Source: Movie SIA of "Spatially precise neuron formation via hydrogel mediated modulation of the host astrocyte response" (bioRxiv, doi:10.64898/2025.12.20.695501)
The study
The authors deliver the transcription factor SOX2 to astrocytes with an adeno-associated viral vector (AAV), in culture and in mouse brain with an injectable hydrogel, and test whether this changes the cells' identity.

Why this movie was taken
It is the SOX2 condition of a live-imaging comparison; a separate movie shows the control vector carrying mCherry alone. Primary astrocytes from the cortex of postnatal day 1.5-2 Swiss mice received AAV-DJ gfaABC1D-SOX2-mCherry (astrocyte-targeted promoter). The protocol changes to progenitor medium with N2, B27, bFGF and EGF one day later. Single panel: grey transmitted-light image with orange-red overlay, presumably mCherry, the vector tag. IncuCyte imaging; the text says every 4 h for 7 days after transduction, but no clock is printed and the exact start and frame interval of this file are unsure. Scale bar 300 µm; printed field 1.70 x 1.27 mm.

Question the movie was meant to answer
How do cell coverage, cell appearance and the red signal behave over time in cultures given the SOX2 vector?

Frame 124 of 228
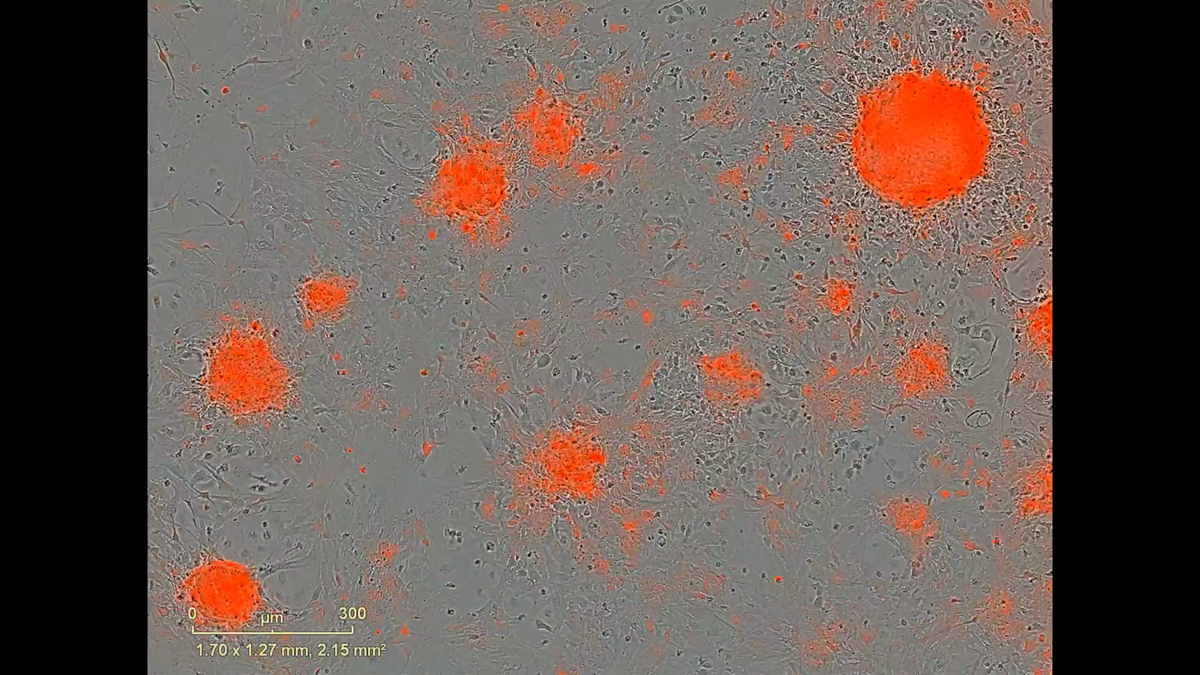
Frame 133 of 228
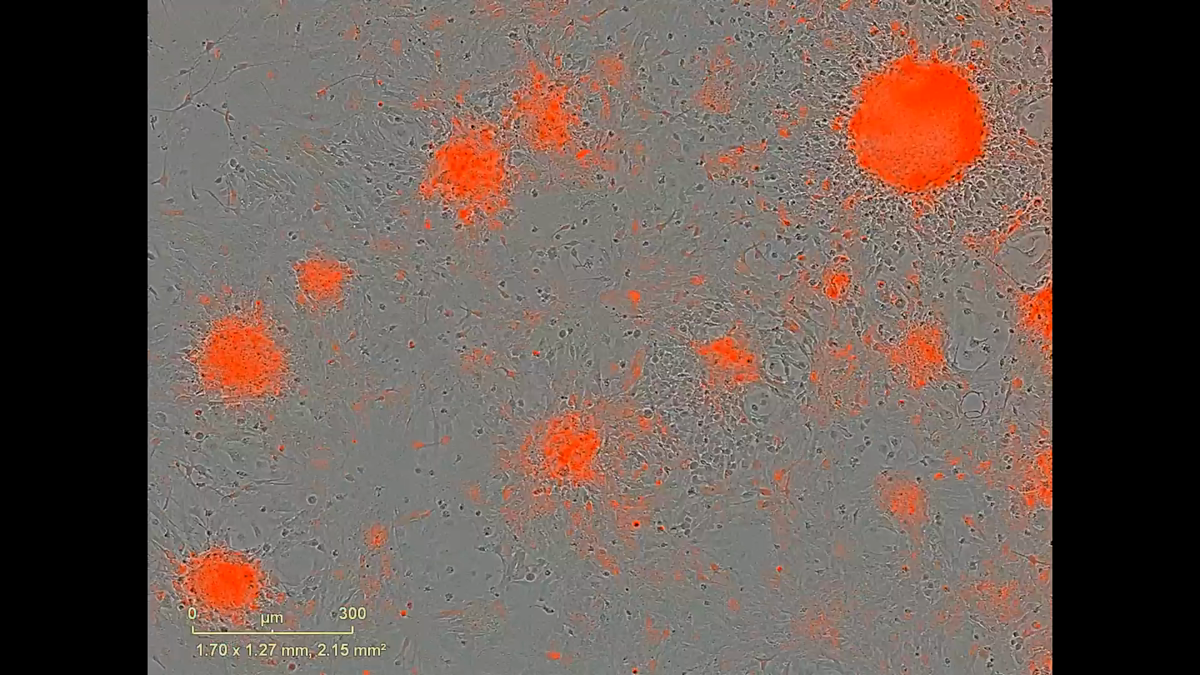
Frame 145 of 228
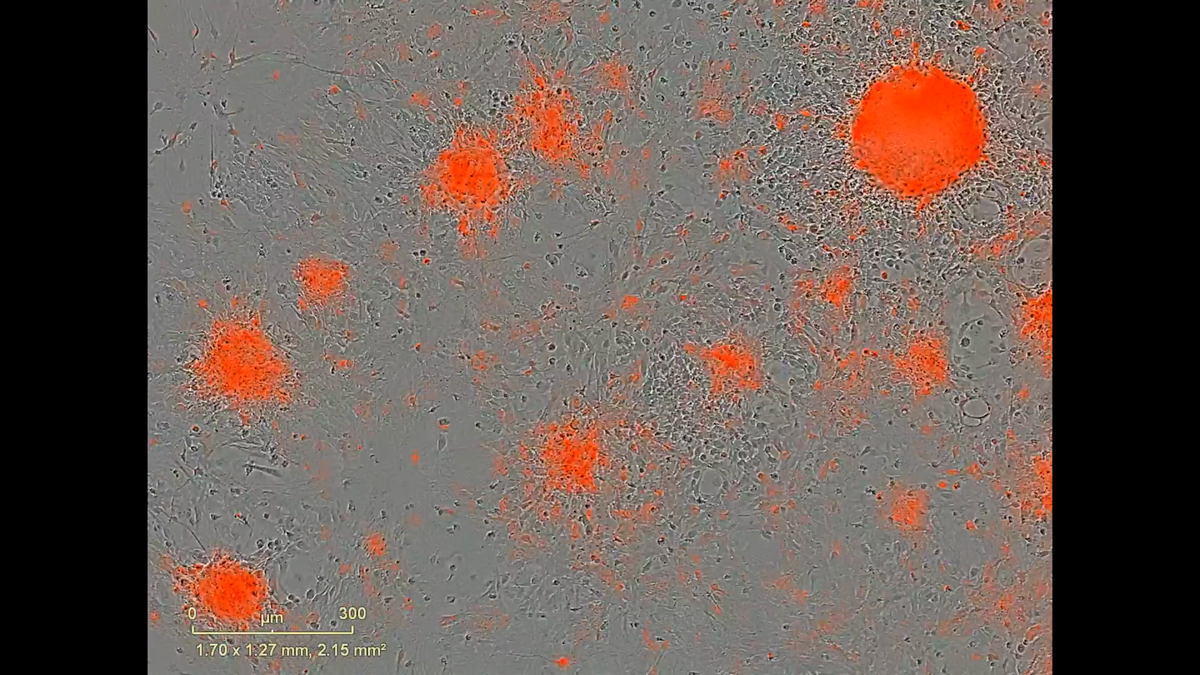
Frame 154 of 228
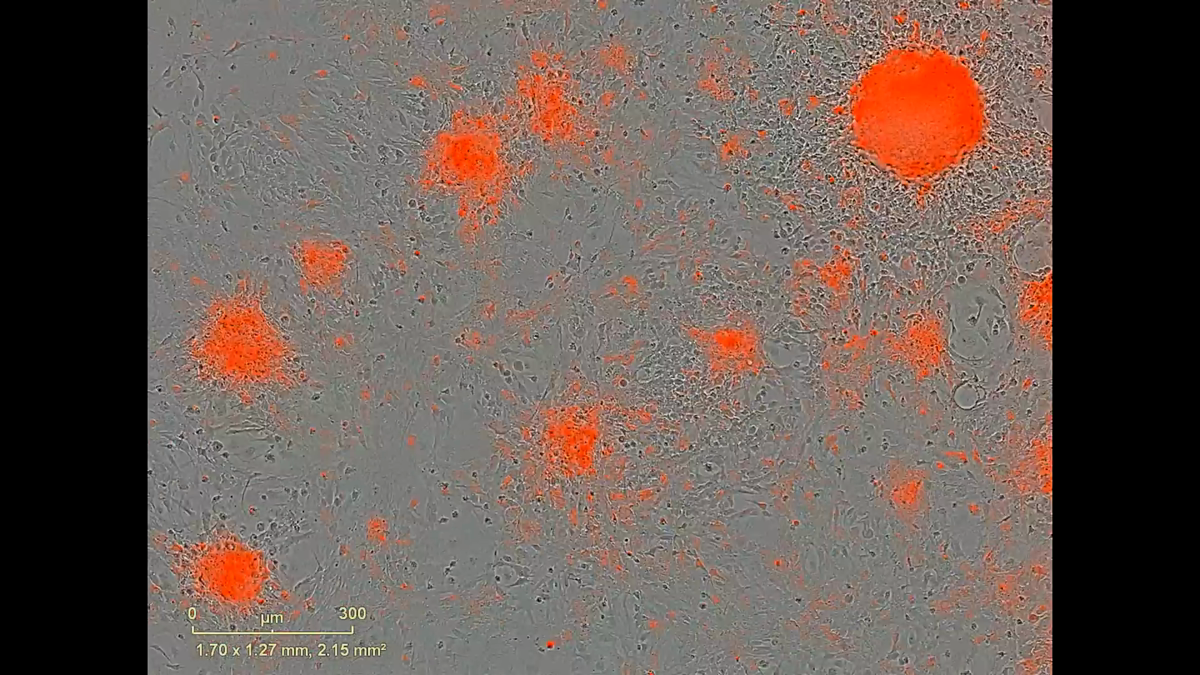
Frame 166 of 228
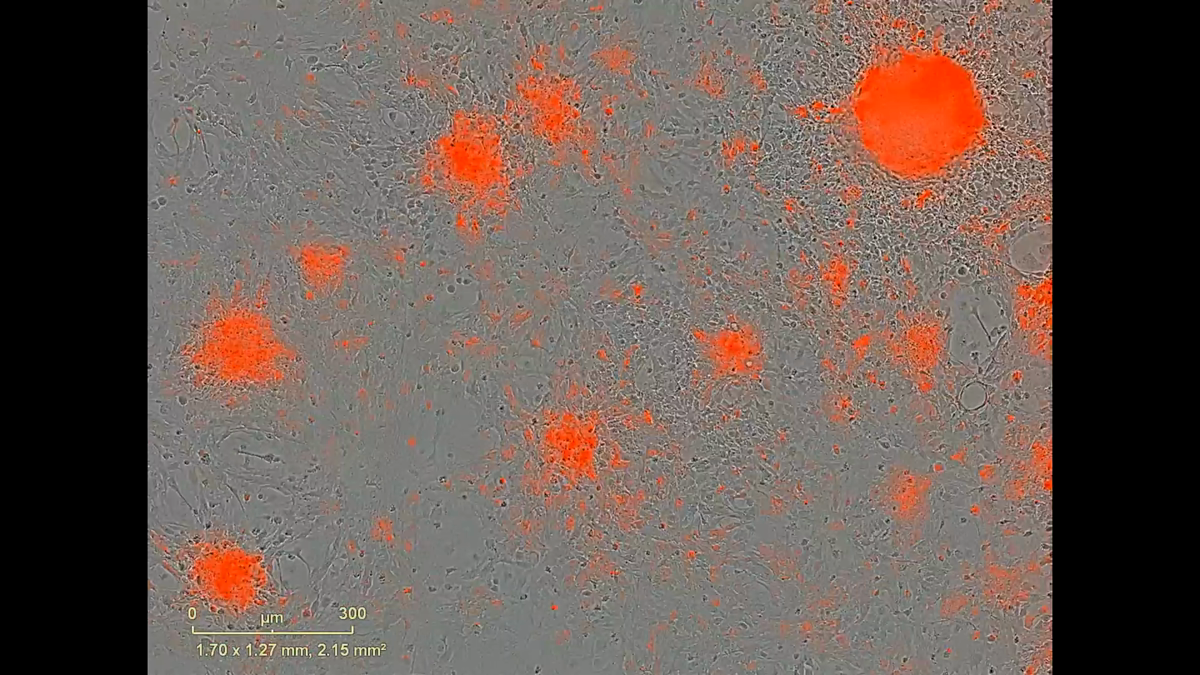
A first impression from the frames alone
Small, mostly unlabelled cells pack around an almost fully labelled cluster. Seen: the largest cluster looks uniformly mCherry-positive, yet the small rounded cells that crowd its surroundings are mostly unlabelled. Smaller labelled clusters lack an equally dense halo. Over roughly the same period the cluster narrows from about 264 to 218 µm. Inference: weakly expressing cells could be sorted out of the cluster. Alternatively, progenitors or microglia could be recruited to it, or multiply there in response to its signals. The area was already more densely populated at the start, and late sharpening exaggerates the crowding, so local density is a real alternative.

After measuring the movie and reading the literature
Unlabelled small cells crowd outward around labelled cluster
In one astrocyte culture given a SOX2-carrying virus, small cells without visible virus label became dense first at the rim of the largest glowing cluster and then farther out, but whether they left the cluster or divided beside it is untested.

The tests that would settle cause, namely following single cells, a division marker and cell-type stains, cannot be done on this movie. Window matching between time points failed. What follows concerns one large cluster in one field.

SOX2 is expected to push astrocytes into division, and the paper uses this movie to show that coverage rises. Where new cells appear, and whether they carry the vector label, is a separate question.

A belt of small unlabelled cells does build up around the largest cluster. Spots 20-120 µm from its edge rise from 1240 to 3547/mm2 by frame 159 while ground away from clusters reads 475-666 in the frames compared. The area began 1.9-fold denser; the ratio reaches 5.8 and falls to 2.0 once the whole field fills. With a rule that cancels sharpening the climb is smaller, 1.7 to 4.1, but still there. The rise starts at the rim and reaches about 250 µm later, in every sector. Beyond that it cannot be told from general filling.

Three measurements go against a special role for this cluster. Only 1 of 6 tracked clusters has the belt. A smaller, seventh cluster gains a dense one-sided unlabelled patch from frame 75-93, which also thickens outward. And the labelled fraction falls far from clusters too. Labelled spots near the big cluster stay at about 43-51 while unlabelled ones go from 208 to 563, but the overlay makes this weak. Red is near saturation, so 'almost fully labelled' is not shown.

The best account is outgrowth and division of progenitor-like cells from the rim, as from a plated neurosphere (about 48%). Division of untransduced progenitors already there, in bFGF and EGF, is close behind (about 34%); the purity staining had no oligodendrocyte-precursor marker. Division at about one doubling in 32-35 h would suffice. Recruitment is disfavoured because nearby ground loses too few cells. Sorting rests on coincident shrinkage, and other clusters shrink without a belt. The control lacks a belt but is sparser, has no similar cluster and almost no red.

The paper reports proliferation, small-cell colonies and mCherry loss, and Figs 1D, 2 and S6E show dense nuclei with little label; I found no mention of the belt. Radial spread from neurospheres and loss of episomal AAV in dividing cells are known. What remains is a modest caution: in this field, much of the crowding is by cells without visible label. A permanent lineage label with OLIG2, SOX2 and EdU would decide.

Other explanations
1) Local division of untransduced progenitors (for example oligodendrocyte precursors) that were already dense there, cluster incidental: about 34%. For: 1.7-2.9x starting density by rule, sufficient doubling rate, the eccentric second patch, and purity staining without an OPC marker (Fig S1). Against: ordered rise from the rim in all sectors.
2) Recruitment from surrounding ground: about 7%. Against: the 250-300 µm band does dip from about 1200 to 800/mm2 (f63-99), but far ground dips too (632 to 499), and the dip is too few cells.
3) Sorting of weak expressers out of the cluster: about 5%. For: cluster narrows as the belt widens. Against: other clusters also shrink without a belt (E 4321 to 2477 px); label inside is unreadable.
4) Microglia: about 4%. Few Iba-1+ cells in the culture (Fig S1D); untested here.
5) Focus, sharpening or display artefact for the whole gradient: about 2%. Sharpness jumps at f171 and from f189 inflate late counts, but same-frame ratios and the quantile rule keep the mid-movie gradient. Dim mCherry below display threshold remains possible.

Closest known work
Nearest: PMC10610048 (opened, passages): neurospheres on poly-D-lysine-coated coralline matrix shed cells radially over seven days while the sphere disaggregates. Same: cells spreading around a cluster. Differs: hippocampal precursors, no vector. What is left as new: the surrounding cells lack visible vector label while the cluster is bright.
PMC3792901 (opened, passages): episomal AAV genomes and expression are lost in dividing cells. Same: a mechanism for missing label. Differs: no astrocytes or spatial pattern.
PMC6916443 (opened, passages): Zfp521 or Sox2 lentivirus turns rat astrocytes into proliferative neural stem cells; Zfp521-GFP gives green aggregates. No unlabelled belt in passages read.
PMC12292243 (opened, passages): Oct4/Sox2/Klf4 in neonatal rat astrocytes with GFAP-driven reporter. No belt in passages read.
PMC4992724 (not opened; abstract only): bFGF, EGF and PDGF-AA expand mouse OPCs, a lead for rival 1.

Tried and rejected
Window matching for outward flow: 2-7% of windows matched in real pairs; the only good pair (f219-225) is a repeated image, so there is no valid positive control and the test says nothing about motion. Automatic tracking of the control's cluster jumped between objects, so its distance profile is discarded; its >250 µm density (about 160-250/mm2) is used only to show that it is sparser. Magnification change at the f189 field shift: rejected, cluster distances change by 2-3% (arithmetic). An earlier front fit through bands to 350 µm (4.6 µm/h, r=0.97) is withdrawn for the outer bands, which rise with the whole field. Nine searches found no unlabelled belt around SOX2-labelled clusters (37 and titles seen there; eight result lists).

